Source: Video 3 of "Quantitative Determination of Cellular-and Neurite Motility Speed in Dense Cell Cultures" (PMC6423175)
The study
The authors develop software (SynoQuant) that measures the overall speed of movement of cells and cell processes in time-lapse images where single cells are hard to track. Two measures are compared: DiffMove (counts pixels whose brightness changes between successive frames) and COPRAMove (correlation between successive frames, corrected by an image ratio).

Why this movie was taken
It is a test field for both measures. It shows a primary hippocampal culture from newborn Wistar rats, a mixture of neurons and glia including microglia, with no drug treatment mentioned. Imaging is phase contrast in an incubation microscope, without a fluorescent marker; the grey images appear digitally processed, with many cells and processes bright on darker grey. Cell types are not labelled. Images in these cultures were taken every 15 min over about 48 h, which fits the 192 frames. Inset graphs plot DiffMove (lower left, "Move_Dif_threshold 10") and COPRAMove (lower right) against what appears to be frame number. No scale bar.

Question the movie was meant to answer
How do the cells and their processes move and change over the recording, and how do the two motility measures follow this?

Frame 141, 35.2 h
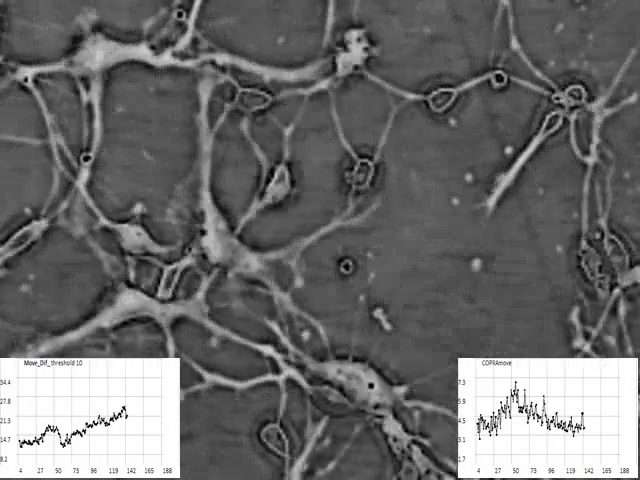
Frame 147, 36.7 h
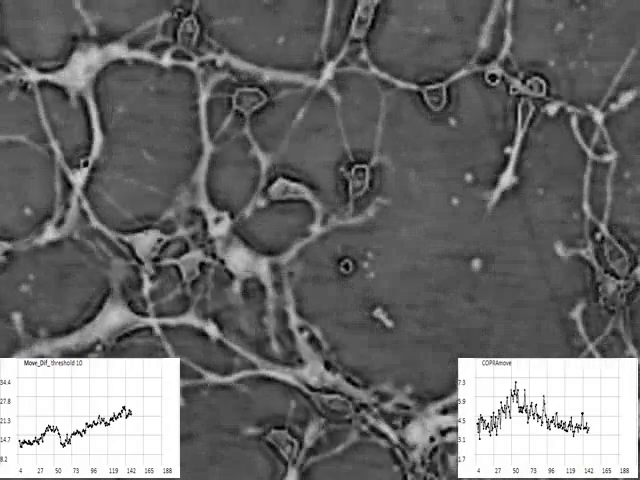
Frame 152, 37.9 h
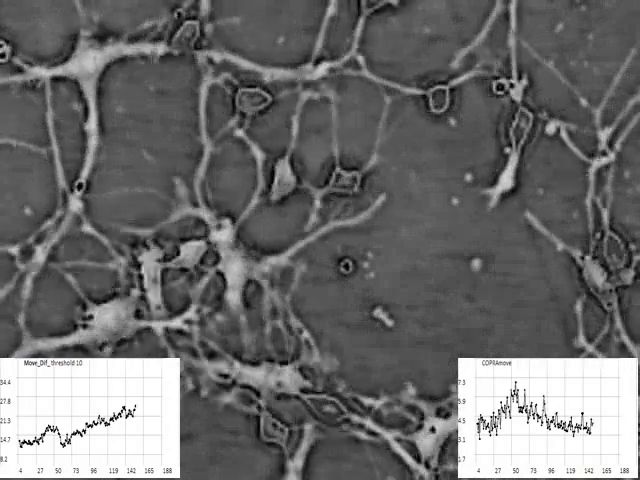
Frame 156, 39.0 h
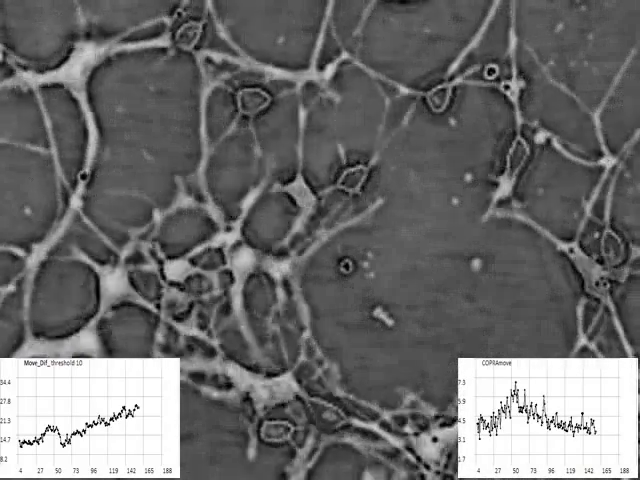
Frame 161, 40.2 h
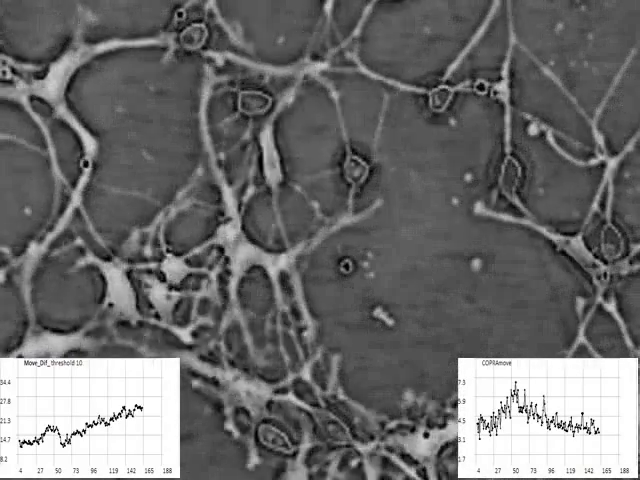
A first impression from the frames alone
A stalled arm tip resumes advance about when a wandering cell touches it. Seen: in the sampled frames from about 34 to 42.5 h the arm's tip stays in nearly the same place for about 8 h, although the network behind it is rebuilt and its neighbour divides. At 43.5 h the mobile probable daughter meets the tip with a thin process. By 43.7 h the tip is beyond its old position, and by about 46 h the arm has crossed the gap. The daughter leaves within one or two frames, so it does not tow the arm all the way. My notes called this sustained protrusion without guidance and missed the long stall. Inference: brief contact could release a stalled front by a signal, a short pull or deposited adhesive material. The alternative is internal: the arm already looks thicker at 43.5 h, so cytoplasm or the soma may have started loading it before contact. This is a single event.

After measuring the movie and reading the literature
Stalled cell arm thickened before a neighbour touched it
In one brain-culture cell, an arm that had stood still for about 11 hours began to thicken 1.25 to 2 hours before a wandering cell was first seen at its tip, so that touch cannot have started the thickening, although it may have helped the tip to move on.

What could not be tested comes first. This is one arm, one restart and one recording, and cause was not manipulated. Video 2 is the same recording, so there is no independent repeat.

The first reader proposed that a stalled cell arm was released when a wandering cell touched its tip. The stall is real and longer than stated: the tip reached its place by frame 126 and stayed until frame 171, about 11 hours, with a thin, faint spell at frames 138-147.

The sequence at restart is different from that proposed. Contact is first visible at frame 174. The arm brightens and widens earlier, from frames 166-169, at four of four brightness thresholds in both halves, and at 167-168 in the wider view. Static objects do not brighten. The first reader's own refuting condition, thickening before contact, is met in this one arm. Fluid or cytoplasm entering the arm is an inference.

The touch may still matter. The largest jump follows it. The visitor stays for frames 174-177, perhaps 178, not one or two frames. At frame 175 the tip lies on the visitor's process and the arm's end turns toward it, then swings back. A brief pull fits but was not tested. The right-hand cell's front had also advanced, and the two met at 178-180.

I looked for comparison cases in the same movie. The right-hand tip stood still at frames 157-167 and moved on at 168 without a wandering cell at its tip: one of one. This arm's own first advance at 117-126 also had none. The upward arm cuts both ways: it extended at frame 127 before contact, fell back, and extended again at 134 after the wandering cell's front met it. So both examined tip contacts were followed by extension, and extension also occurred without contact. These few cases, chosen by eye, give no rate.

Several measurements oppose internal reactivation. The arm was about equally thick and bright at 125-137 without advancing. The tip step at 172 barely exceeds the old range. The thin spell ended just as the same cell touched the shaft at 147-148.

The paper shows the arm in Figure 7C-D without comment; passages read discuss only overall motility. The nearest opened result is protrusion after microglial contact, with many events and controls.

Verdict: a true stall and restart; contact did not start the thickening in this arm. Whether contact aided the final advance is undecided.

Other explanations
1) Tip contact helped to release a primed arm, by signal or adhesive material (about 0.20). For: the largest jump follows contact; 2 of 2 examined tip contacts were followed by extension. Against: thickening came first; tips also extended without contact. Untested.

2) Towing alone explains the advance (about 0.10). For: at frame 175 the tip lies on the visitor's process, having moved from (383,210) to (403,181), and distal angle goes 29, 54, 39 degrees at 174, 175, 177. Against: the arm was already thicker, and the bright cell body went on filling it after the visitor left.

3) The wanderer's earlier contacts with shaft or base started it (about 0.05). For: bright knob of its trailing process at the arm base at 164-167; thin phase ended at shaft contact, 147-148. Against: contacts from 147 onward did not carry the tip past its old position for about 6 h.

4) Signals between the two facing fronts (about 0.03). The right-hand front advanced at 168, as the arm thickened: one coincidence.

5) Imaging artefact (about 0.02): controls flat. Contact by thin processes before frame 174, invisible at 15-min sampling and 10x, is not excluded.

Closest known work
Nearest opened: PMC5007295 (passages). Microglial contact with dendrites is followed by new filopodia, median latency 3 min, in 45% of contact points against 6-9% nearby. Same: touch by a mobile cell, then protrusion. Differs: in vivo, new filopodia on dendrites, many events with controls. Left as new here: only a single long-stalled arm of an unidentified cell that thickened before the touch.

PMC7862658 (passages): contact-dependent migration of Drosophila myotubes; cites Thomas and Yamada 1992, 'Contact stimulation of cell migration' (seen only as a reference). Differs: cohesive cells, perturbation tests.

PMC5561127 (passages): axons lengthened by outside forces. Differs: cell bodies move away from fixed tips, in vivo.

PMC5532600 (abstract only, not opened): swelling of the proximal leading process in migrating neurons. Same: a process dilates during migration. Differs: cortical neurons.

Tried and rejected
Drift, duplicate frames and brightness changes as causes: rejected. Single-threshold onset: replaced by 4 thresholds plus Video 2. Bright-front kymograph: too noisy. My earlier statement that shaft contact had no effect: narrowed, since the arm recovered from its thin phase at that time. Cell-body loading as the general rule before restart: not supported in the right-hand arm. Scoring stalled tips in Video 2: resolution and 5-frame spacing too coarse, no rate claimed. Division origin of the wanderer: a round cell at 137 followed by an elongated pair at 138-140 fits a division but is not proven.

